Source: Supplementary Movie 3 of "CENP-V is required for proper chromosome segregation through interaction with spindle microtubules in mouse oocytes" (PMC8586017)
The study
The authors made mice without CENP-V, a protein first described at kinetochores of human mitotic cells. They take oocytes held at the germinal vesicle (GV) stage in milrinone, release them to resume meiosis in culture, and film maturation with and without the protein.

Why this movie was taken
It shows one Cenp-V-/- (knockout) oocyte, for comparison with a control oocyte filmed in the same way. The oocyte was injected with mRNAs for two markers: beta-tubulin-GFP (magenta, microtubules) and histone H2B-RFP (cyan, chromosomes). Single panel, both colours overlaid. Each frame is a maximum intensity projection of a confocal stack, so depth is flattened. One frame every 30 min; the printed clock is hours:minutes from the GV stage, running from 04:00 to 15:30. Scale bar 10 µm. Unless stated otherwise, the paper's oocytes come from young adult females.

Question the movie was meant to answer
How do the chromosomes and microtubules behave over time in an oocyte without CENP-V, and does the oocyte divide during the period filmed?

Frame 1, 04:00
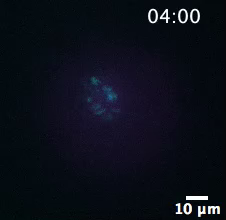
A fully grown mouse oocyte is leaving its long prophase I arrest. Once milrinone is washed out, cAMP falls, Cdk1–cyclin B activates, the germinal vesicle breaks down and the 20 bivalents condense. Mouse oocytes lack centriolar centrosomes, so many acentriolar microtubule-organizing centres, helped by Ran-GTP around the chromosomes, normally build a microtubule mass that becomes bipolar over several hours. The bivalents then align, the spindle moves to the cortex, and once the checkpoint is satisfied APC/C triggers homologue separation and extrusion of a small polar body. This oocyte lacks CENP-V, so the movie tests which of these steps still work without it: spindle assembly, alignment, anaphase or cytokinesis.

At present the oocyte is at the very start of meiosis I. H2B marks condensed chromatin in separate clumps scattered around a rough ring about 15 by 20 µm, somewhat off-centre in the cell, so the chromosomes have not been gathered onto a spindle. Tubulin is faint and diffuse through the cytoplasm, only slightly stronger around the chromatin, with no poles or fibres. This probably means the nuclear envelope is just breaking down or has recently gone, but no envelope marker is present to settle it. Weak signal may partly reflect reporter proteins still accumulating from injected mRNA, so sparse early microtubules could be missed.

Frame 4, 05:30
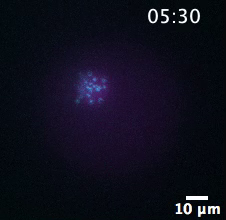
The oocyte is now in prometaphase I. Its chromatin has condensed into roughly 15 or more separate compact bodies, probably individual bivalents, some overlapping in projection; at 04:30 H2B still marked thicker strands and at 05:00 a mixture of strands and clumps. The time of germinal vesicle breakdown is not recorded. Tubulin was already stronger between the chromatin clumps than in the surrounding cytoplasm at 04:00, and about 1.5 times stronger at 04:30, where an intact nucleus would normally exclude it. The envelope had therefore probably become leaky or gone by the start of filming, which fits other work in which it breaks down about 1 h after release from milrinone (PMC4659839).

Tubulin is now about twice as strong among the bivalents as in the nearby cytoplasm, consistent with chromatin-driven microtubule assembly and local MTOCs, but no fibres, poles or axis can be resolved. The cytoplasm has brightened as well, so part of the rise is probably accumulating reporter. The bivalents remain scattered through a cluster about 14 µm wide, with no plate. The cluster also lies several micrometres nearer the cortex; cell rotation or drift could explain this, and without a visible spindle it is not evidence of spindle migration. Condensation has thus proceeded without CENP-V.

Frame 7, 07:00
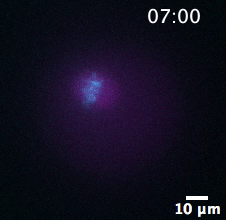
The oocyte has built a microtubule mass around its chromosomes and is drawing the bivalents into a band, so spindle assembly and congression have both begun without CENP-V. At 06:00 several bivalents still lay at the edge of a tubulin-rich ball, while others had bunched within it. By 06:30 the outliers had joined a compact group, and tubulin extended beyond the chromatin on opposite sides. H2B now marks a ragged band about 15 by 8 µm, crossing a tubulin mass roughly 20 µm long.

This suggests an early bipolar spindle, with kinesins on the chromosome arms and early kinetochore contacts probably pushing and pulling bivalents toward its middle. Tubulin is stronger on the side facing the cell interior, but poles and fibres are unresolved, so spindle tilt could explain the asymmetry. The band is too broad and uneven to call metaphase. The chromosomes have hardly moved relative to the cortex, so spindle migration is not evident.

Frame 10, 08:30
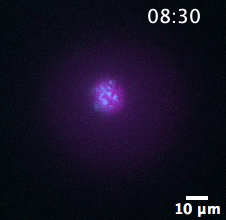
The oocyte is still in prometaphase or early metaphase I, and its microtubule mass is growing denser around bivalents that no longer form a band. By 07:30 tubulin marks a rounder body. By 08:00 H2B resolves separate bivalents across it, and now they occupy an area about 11 by 14 µm within a tubulin mass about 15 by 16 µm, with no visible poles.

Two explanations fit. The spindle may have turned so that we look down its axis, which would make a plate appear as scattered chromosomes in a disc. Alternatively, bipolarity was weak and the bivalents have spread through a ball while kinetochore attachments are remade. Flattened depth prevents a choice, so my earlier early-bipolar reading is less secure.

Tubulin brightens more in the mass than in the cytoplasm, suggesting continued polymerization rather than reporter accumulation alone. The whole assembly has moved several micrometres toward the cell centre, mostly since 08:00, by either recentring or cell rotation. No homologue separation or polar body is visible.

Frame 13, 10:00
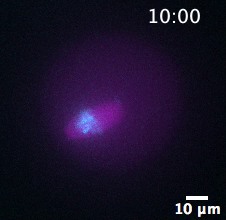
The oocyte now has a clearly elongated, probably bipolar spindle, so CENP-V is not essential for making one. At 09:00 tubulin still marked a rounded mass; it had become oval by 09:30 and now spans about 30 by 12 µm. Kinesin-5 sliding and pole focusing could lengthen it this way, although a tilted spindle turning side-on would add to the apparent change.

Most bivalents have gathered into a dense clump, but it still extends about 10 µm along the axis and lies off the spindle's middle, nearer the end facing the cortex. That weakens my idea that the 08:30 scatter was a finished plate seen end-on. At 09:30 a faint H2B-marked body sat just outside the microtubules, and a fainter trace remains near the inner end, possibly an unaligned bivalent.

The spindle has also shifted outward, with one end leading, as expected for actin-driven migration, though cell rotation could contribute. The chromatin has not split into two sets, so anaphase is not evident.

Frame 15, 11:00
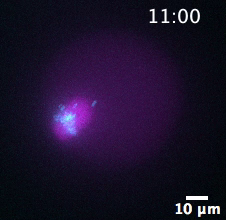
The oocyte is still in prometaphase I, with its spindle near the cortex but several chromosomes not congressed. Most bivalents now form an irregular band about 12 µm long across the spindle. At least three H2B-marked bodies lie apart from it, including a rod at the inner pole, beyond the densest microtubules. It may be the body glimpsed there at 10:00, but it is not distinct at 10:30, so continuity is uncertain. Such outliers probably lack stable bipolar attachment. Whether a few of them would hold back APC/C is debated: several misaligned bivalents have been reported not to delay mouse meiosis I (reviewed in PMC5665484), while another study found that a single bivalent can restrain it (PMC3220673). Neither attachment nor checkpoint activity is labelled here.

The spindle has shortened in projection from about 30 to 23–24 µm, without widening, and its tubulin has brightened; compaction with denser microtubules or a tilt in depth could do this. It has moved 5–6 µm outward with one pole still leading and its axis within about 25 degrees of the cell's radius, as expected for actin-driven migration. Anaphase and polar body extrusion are not visible. The study's control oocyte (Supplementary Movie 2) had separated its homologues by 10:30 and is forming a polar body at 11:00, so this oocyte is behind that one cell.

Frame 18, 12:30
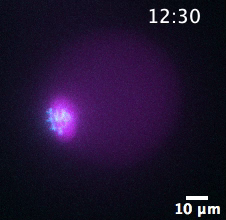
The oocyte remains in meiosis I, with its spindle against the cortex, now turned side-on to it, and its bivalents still not in a tight plate. The last approach, about 3 µm, was over by 11:30; since then the spindle has stayed put while its axis swung from roughly radial to roughly parallel to the cortex. At 11:30 tubulin marked a rounder mass, about 16–18 µm across, in which H2B outlined several rings. These are probably bivalents held by chiasmata, so homologues were apparently still joined then.

The microtubules have since become oval again, about 21–22 µm long. The round stage was shorter but no wider than the spindle before or after it, which favours a spindle passing through an end-on view over a real collapse, although loss of polymer cannot be excluded. H2B now spreads over about 12 by 12 µm, with a row of bodies along the cortical flank outside the densest microtubules, suggesting incomplete congression, though tilt could broaden a plate.

The inner outlier persisted at 11:30 but is indistinct from 12:00; it may have joined the group or be hidden by overlap. No anaphase or polar body is visible, although the study's control oocyte (Supplementary Movie 2) had extruded its polar body by 11:00–11:30. Compared with that one cell, meiosis I is prolonged here.

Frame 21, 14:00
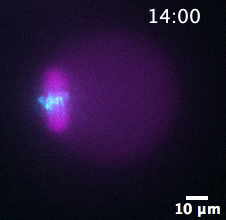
The oocyte has re-formed a long, barrel-shaped bipolar spindle and brought most of its bivalents to the middle, the closest it has come to metaphase I alignment so far. The tubulin-marked spindle lengthened steadily, from about 21 µm at 12:30 to 24 µm at 13:00, 28 µm at 13:30 and 30 µm now, with almost no change in width. Kinesin-driven sliding could do this, but the axis also swung between frames, so turning side-on probably explains part of the change and of the broad chromatin at 12:30.

H2B now marks a band about 13–14 µm across and 6–8 µm along the axis, centred within about 1 µm of the spindle's middle. A separate body on the inner flank at 13:00 lay beside the main group at 13:30 and is no longer distinct, consistent with late congression. The band remains ragged, with chromosomes protruding beyond the microtubules on the cortical side; the plate of the study's control oocyte (Supplementary Movie 2) was about 5 µm thick just before it divided.

The spindle lies against the cortex, parallel to it, whereas the control spindle pointed one pole at the cortex. The chromatin remains one group and no polar body is visible more than three hours after that control divided, suggesting persistent meiosis I; checkpoint restraint is possible, but unlabelled.

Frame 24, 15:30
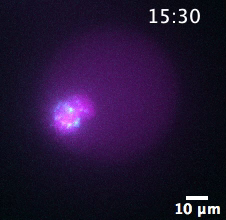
The oocyte reaches the end of filming without a visible division, about five hours after the study's control oocyte (Supplementary Movie 2) separated its homologues. At 14:30 H2B still marked a mid-spindle band, about as compact as at 14:00, so alignment can approach metaphase I without CENP-V, but no stable plate persisted: by 15:00 the band had loosened.

The tubulin-marked spindle shortened in projection from about 28 µm at 14:30 to 25–26 µm by 15:00, then to an oval mass near 22 by 16 µm, about 3 µm farther inward and with its longer axis now pointing toward the cell interior. H2B now forms a patchy ring about 12–14 µm across bright tubulin, with fainter bodies toward the interior. The ring, and a width that hardly changed as length fell, favour a chromosome belt seen nearly along a spindle turned in depth, although real loss of alignment remains possible.

No separated homologue sets or polar body are apparent, but flattened depth could hide an early split. The oocyte probably remains in meiosis I. Sustained checkpoint signalling could hold it there, but nothing in the movie reports it. Delay and permanent arrest also stay open: a knockout oocyte given CENP-V-GFP (Supplementary Movie 4) separated its chromosomes only at 15:30 and extruded a polar body at 16:00, after this film stops.

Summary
A mouse oocyte resuming meiosis must condense its bivalents, build a spindle without centrioles, align the bivalents, move the spindle to the cortex, then separate homologues into a small polar body. This CENP-V-null oocyte completed the early steps. Its nuclear envelope was probably leaky or gone by 04:00, since tubulin was already enriched among the chromatin, and by 05:30 H2B marked compact, scattered bivalents. Microtubules gathered around them by 07:00 and formed a clearly elongated, probably bipolar spindle about 30 µm long by 10:00. The spindle approached the cortex between 09:00 and 11:30, pole first from 10:00, probably by actin-driven migration, although cell rotation could contribute; it then turned side-on.

Alignment was slow and unstable. Chromosomes lay away from the main group at 09:30 and 11:00, and a long spindle with its most compact, still ragged band came at 14:00–14:30. By 15:30 the spindle was a short oval carrying a patchy chromosome ring; a turned spindle is the likelier reason, but lost alignment is possible. No anaphase or polar body appeared.

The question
The movie answers in part. Without CENP-V, this oocyte condensed its chromosomes (05:30), built a bipolar spindle (10:00), brought it near the cortex (11:30) and approached alignment (14:00–14:30), but held no stable plate in these projections. It did not visibly divide by 15:30, although flattened depth could hide an early split. The control oocyte (Supplementary Movie 2) had a plate about 5 µm thick at 09:30, separated homologues by 10:30 and was extruding a polar body at 11:00, so this oocyte is at least five hours behind it. That contrast is the clearest result, but it compares one cell with one cell. Filming ends too soon to separate delay from permanent arrest: a knockout oocyte given CENP-V-GFP (Supplementary Movie 4) extruded its polar body only at 16:00. Checkpoint activity was not labelled.

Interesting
First, the spindle repeatedly changed projected length, about 30 µm at 10:00, 18 µm at 11:30, 30 µm at 14:00 and 22 µm at 15:30, while its width hardly changed. A spindle that collapsed at constant volume should widen, so turning in depth is the simpler reading; unstable poles remain possible at low confidence. Three-dimensional tracking of labelled poles every few minutes would decide.

Second, chromosomes strayed beyond the densest microtubules, at the inner pole at 11:00 and along the cortical flank at 12:30. They may lack stable bipolar attachment. The displacement is fairly certain, the cause is not. Whether a few such bivalents could stop anaphase is debated: several misaligned ones have been reported not to delay meiosis I (reviewed in PMC5665484), while a single bivalent inhibited it in another study (PMC3220673). Kinetochore tracking, cold-stable microtubule staining and Mad2 imaging would test it.

Third, the spindle lay parallel to the cortex from about 12:30 to 15:00, whereas the control kept one pole toward the cortex and divided. Position is fairly certain; meaning is not, because the rescued oocyte's spindle also looked side-on shortly before its anaphase. Migration may therefore proceed while APC/C stays restrained. Imaging cortical actin and securin or cyclin B1 reporters, then inhibiting the checkpoint kinase Mps1, would show whether anaphase and extrusion can be released.

